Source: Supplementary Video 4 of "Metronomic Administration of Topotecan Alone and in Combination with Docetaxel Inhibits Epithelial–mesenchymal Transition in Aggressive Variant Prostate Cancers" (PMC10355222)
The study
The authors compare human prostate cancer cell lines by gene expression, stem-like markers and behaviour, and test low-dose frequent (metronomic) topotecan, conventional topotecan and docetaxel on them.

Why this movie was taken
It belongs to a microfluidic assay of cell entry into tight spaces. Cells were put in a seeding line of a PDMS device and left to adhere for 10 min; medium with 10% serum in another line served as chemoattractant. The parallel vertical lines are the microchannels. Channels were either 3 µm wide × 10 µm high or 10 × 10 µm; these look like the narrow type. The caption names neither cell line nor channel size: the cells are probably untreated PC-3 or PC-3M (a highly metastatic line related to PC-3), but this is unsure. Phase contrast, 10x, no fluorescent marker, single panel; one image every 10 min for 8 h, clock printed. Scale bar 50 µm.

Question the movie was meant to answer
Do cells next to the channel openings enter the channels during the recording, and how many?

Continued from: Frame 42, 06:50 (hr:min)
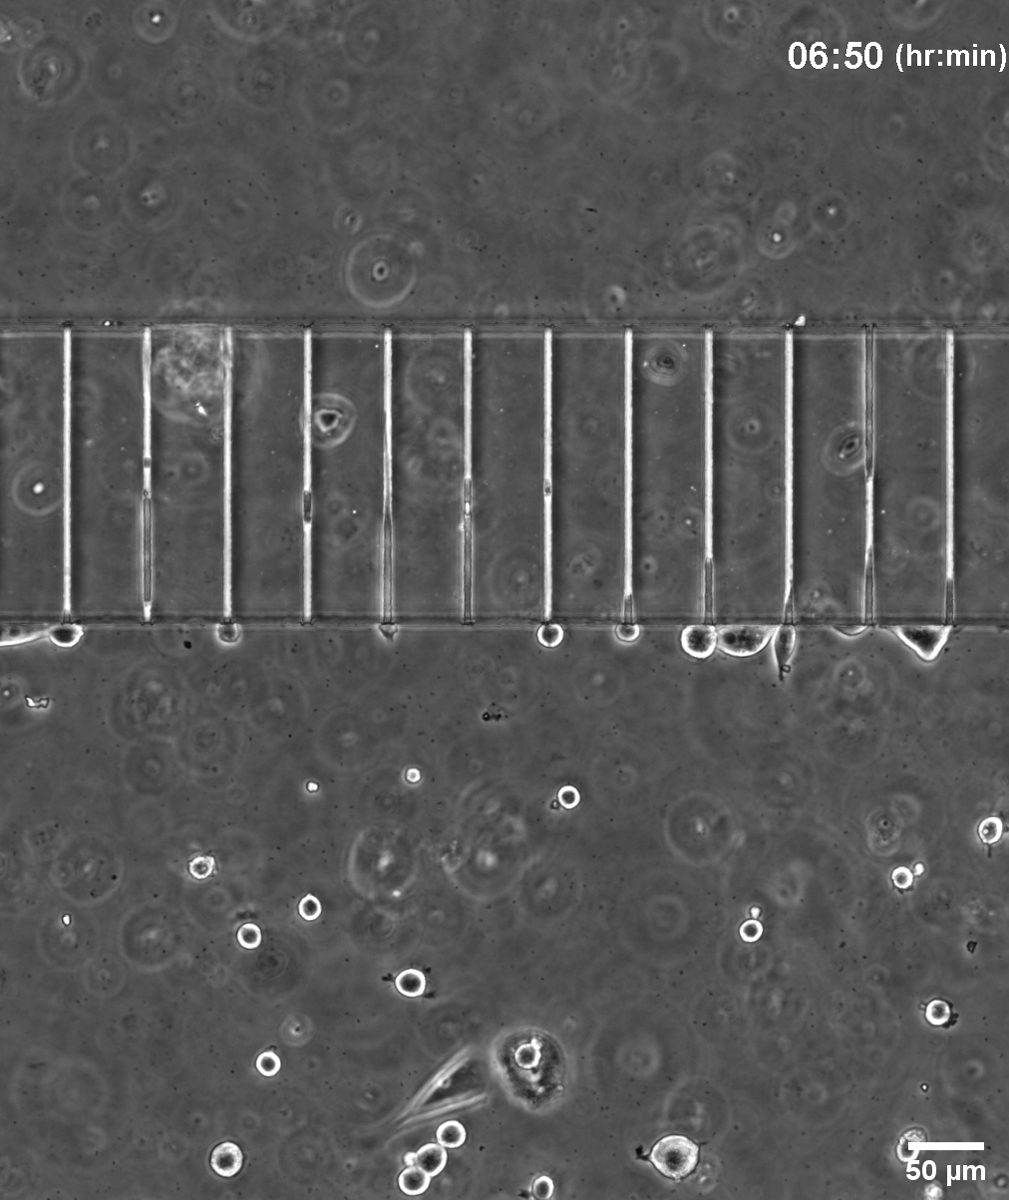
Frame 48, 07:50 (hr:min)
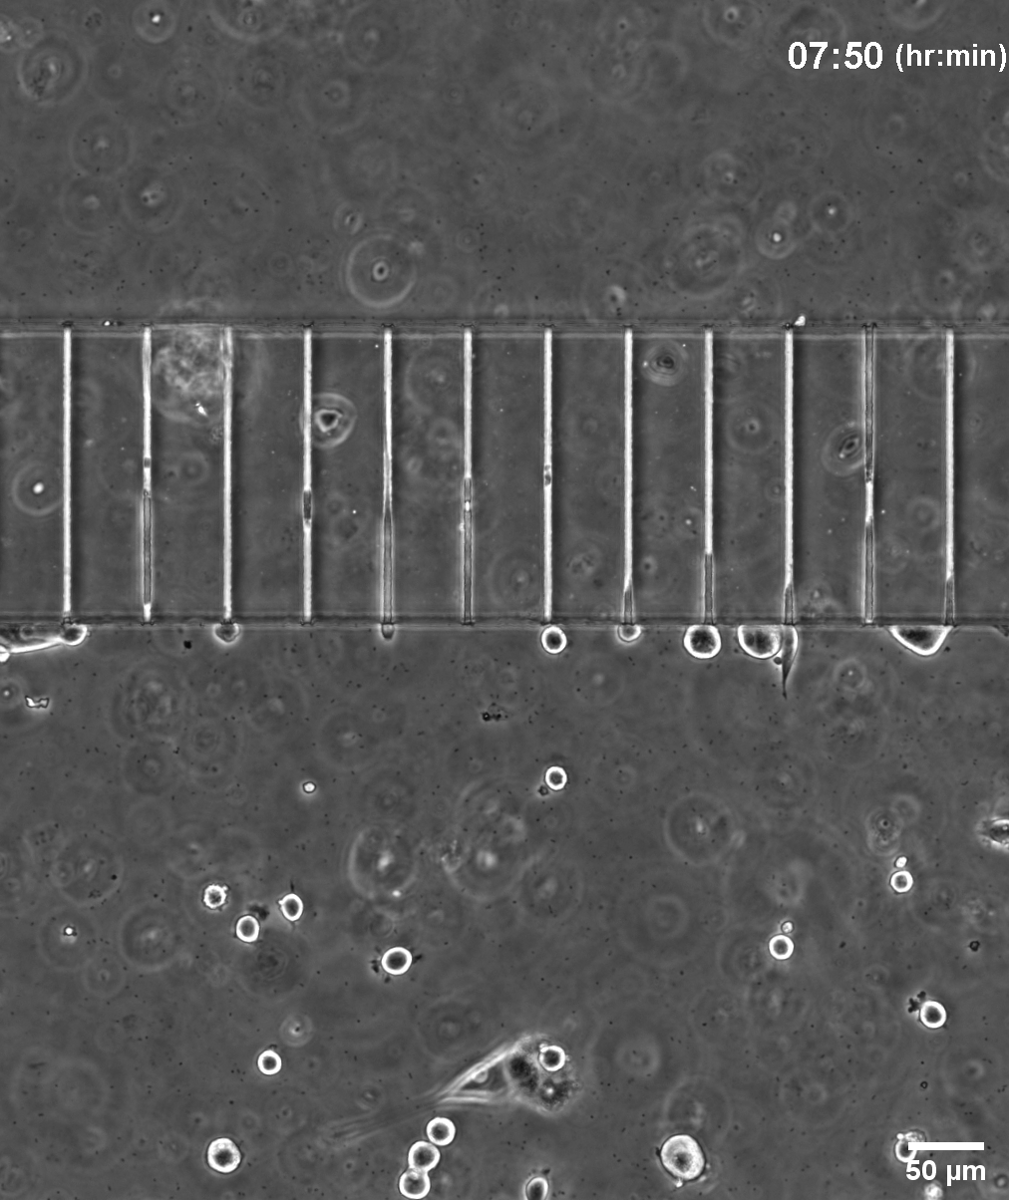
The second cell in channel eleven completes the fourth whole-body entry from the seeding side: its outer cap shrinks to a small bud by 07:20 and is gone by about 07:30, and its front advances from about 45 to 65–70 µm over the interval. If it fills a 3 × 10 µm gap, it now holds about 2,000 µm³, equal to a 16 µm sphere, so a whole small cell, presumably with its nucleus, fits inside. One opening has therefore admitted two cells. The leader still does not emerge, so the follower closes the distance to it.

The fifth cell extends its thin process another 10 µm, to about 150 µm, but its thick front gains only a few micrometres and the remnant stays outside, so reaching far ahead does not bring the body in. The eighth and ninth processes lengthen slightly and the twelfth stays stalled; the sixth's rear briefly bulges out of its mouth near 07:10. The large cell that once sat at mouth ten rounds up around 07:20, losing its spread along the wall, while its replacement's outward tail stretches and thins, keeping it pulled both ways.

In the seeding line, the fan-shaped cell moves until it overlaps a large granular neighbour, perhaps on another surface, leaving thin trailing fibres, probably retraction fibres. Most others stay round and drift.

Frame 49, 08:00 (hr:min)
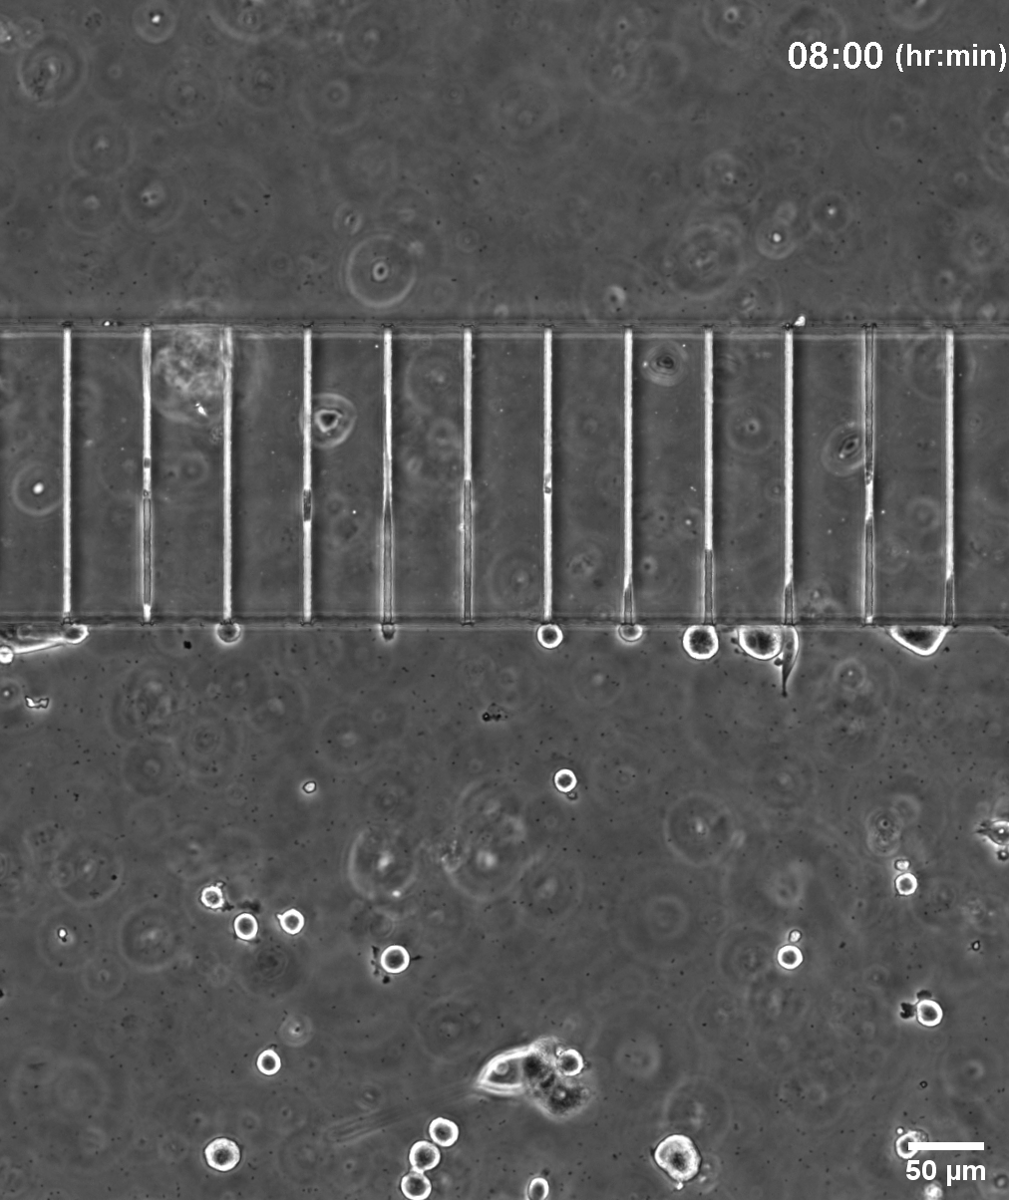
The recording ends with four whole-body entries from the seeding side: one cell each in channels two and six, and two in channel eleven. These cells can therefore enter the gaps within hours, but most occupied mouths yield only probing or partial loading. No new entry occurs in the last 10 minutes. The fifth cell keeps its outer remnant despite a thin process about 150 µm long; the eighth, ninth, twelfth and the replacement cell at mouth ten hold their processes with bodies outside, and no cell that entered emerges on the serum side. Initiating a protrusion is evidently easier than transferring the body, probably because of nuclear resistance and limited wall traction. The small body in channel four, which came from the serum side, lies still near mid-channel. Without a serum-free comparison, the movie cannot show that the gradient drove entry.

In the seeding line, the fan-shaped cell's tail recoils about 25–30 µm toward its granular neighbour. Thin fibres remain where the tail had been, supporting retraction fibres left after adhesion failed under contraction. Round cells still shift only a few micrometres, so their weak attachment persists.

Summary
To enter a gap, a cell must extend a protrusion, grip the walls and pull in its body, including the stiff nucleus. Captured cells began probing within 30 minutes. Cell six was the first wholly inside from the seeding side, at 01:30, followed by cell two at 02:40 and cell eleven at about 04:10–04:20. A neighbour took over the vacated eleventh mouth by 05:20 and was inside by about 07:30. In each case the outer cap vanished as the inner segment grew, probably through wall traction and rear contraction.

Many attempts stopped short. Cell three, capped and partly loaded at 01:30, was round outside again by 04:00. Cell five sent a thin process to about 110 µm by 03:50 and about 150 µm by the end, yet its thick front reached only about 75 µm and a remnant stayed outside. Entry did not guarantee onward travel: the first cell in channel eleven moved 40–50 µm between 04:20 and 05:00 and reached the exit by 06:00, whereas two stalled and six backed up about 15 µm until its rear lay at the mouth again. In the seeding line, early spreading gave way to widespread rounding and drift.

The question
Yes. Four cells entered completely in 8 h, through three of the eleven initially occupied mouths: one each in channels two and six, and two in channel eleven. The frame at 01:30 shows cell six inside, 03:10 adds cell two, 06:00 shows the first cell in eleven near the exit, and 08:00 shows both cells there. Cell five is nearly in but not counted; cells eight, nine, twelve and the small cell that took over mouth ten only probed, and one and three withdrew. A fifth, small body in channel four is also not counted: it was already partly inside from the serum side at 00:00, moved away from the serum, and may be a fragment.

The movie answers the question clearly for this field, although without a nuclear label the count rests on body outlines. It cannot show that serum drove entry, compare channel widths or cell lines, or give a population rate.

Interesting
1. The largest mouth cells never entered. A 25 µm sphere holds about 8,000 µm³, needing roughly 270 µm of a 3 × 10 µm channel, longer than these (about 195 µm). Narrow channels may therefore select small cells, although several small ones also failed. The geometry is fairly secure if the width is right; the selection is tentative. Test: measure volume and nuclear size before entry, across widths.

2. Cell five's thin process crossed about three quarters of the channel without bringing its body in. This separates protrusion from body transfer, as in breast cancer cells, which protrude at any channel width but are held back by the nucleus below about 7 × 5 µm (PMC4567073). Confidence is high for the long process, moderate for the nucleus as the cause. Test: label nuclei and vary lamin A/C.

3. Two freed mouths, ten and eleven, were taken over by neighbours along the wall, and the follower in eleven went from probing to entry in about 2 h, against nearly 4 h for the leader. The leader may have left matrix or cues, or the follower was simply smaller. Confidence is low (one pair). Test: compare first and second entrants, with matrix staining.

4. Confined cells stayed elongated while most open-surface cells rounded up. Walls may replace strong adhesion, although passive squeezing also keeps cells long. Confidence is moderate for the contrast, low for the cause. Test: block integrins or myosin, and vary wall coating, while tracking both groups.

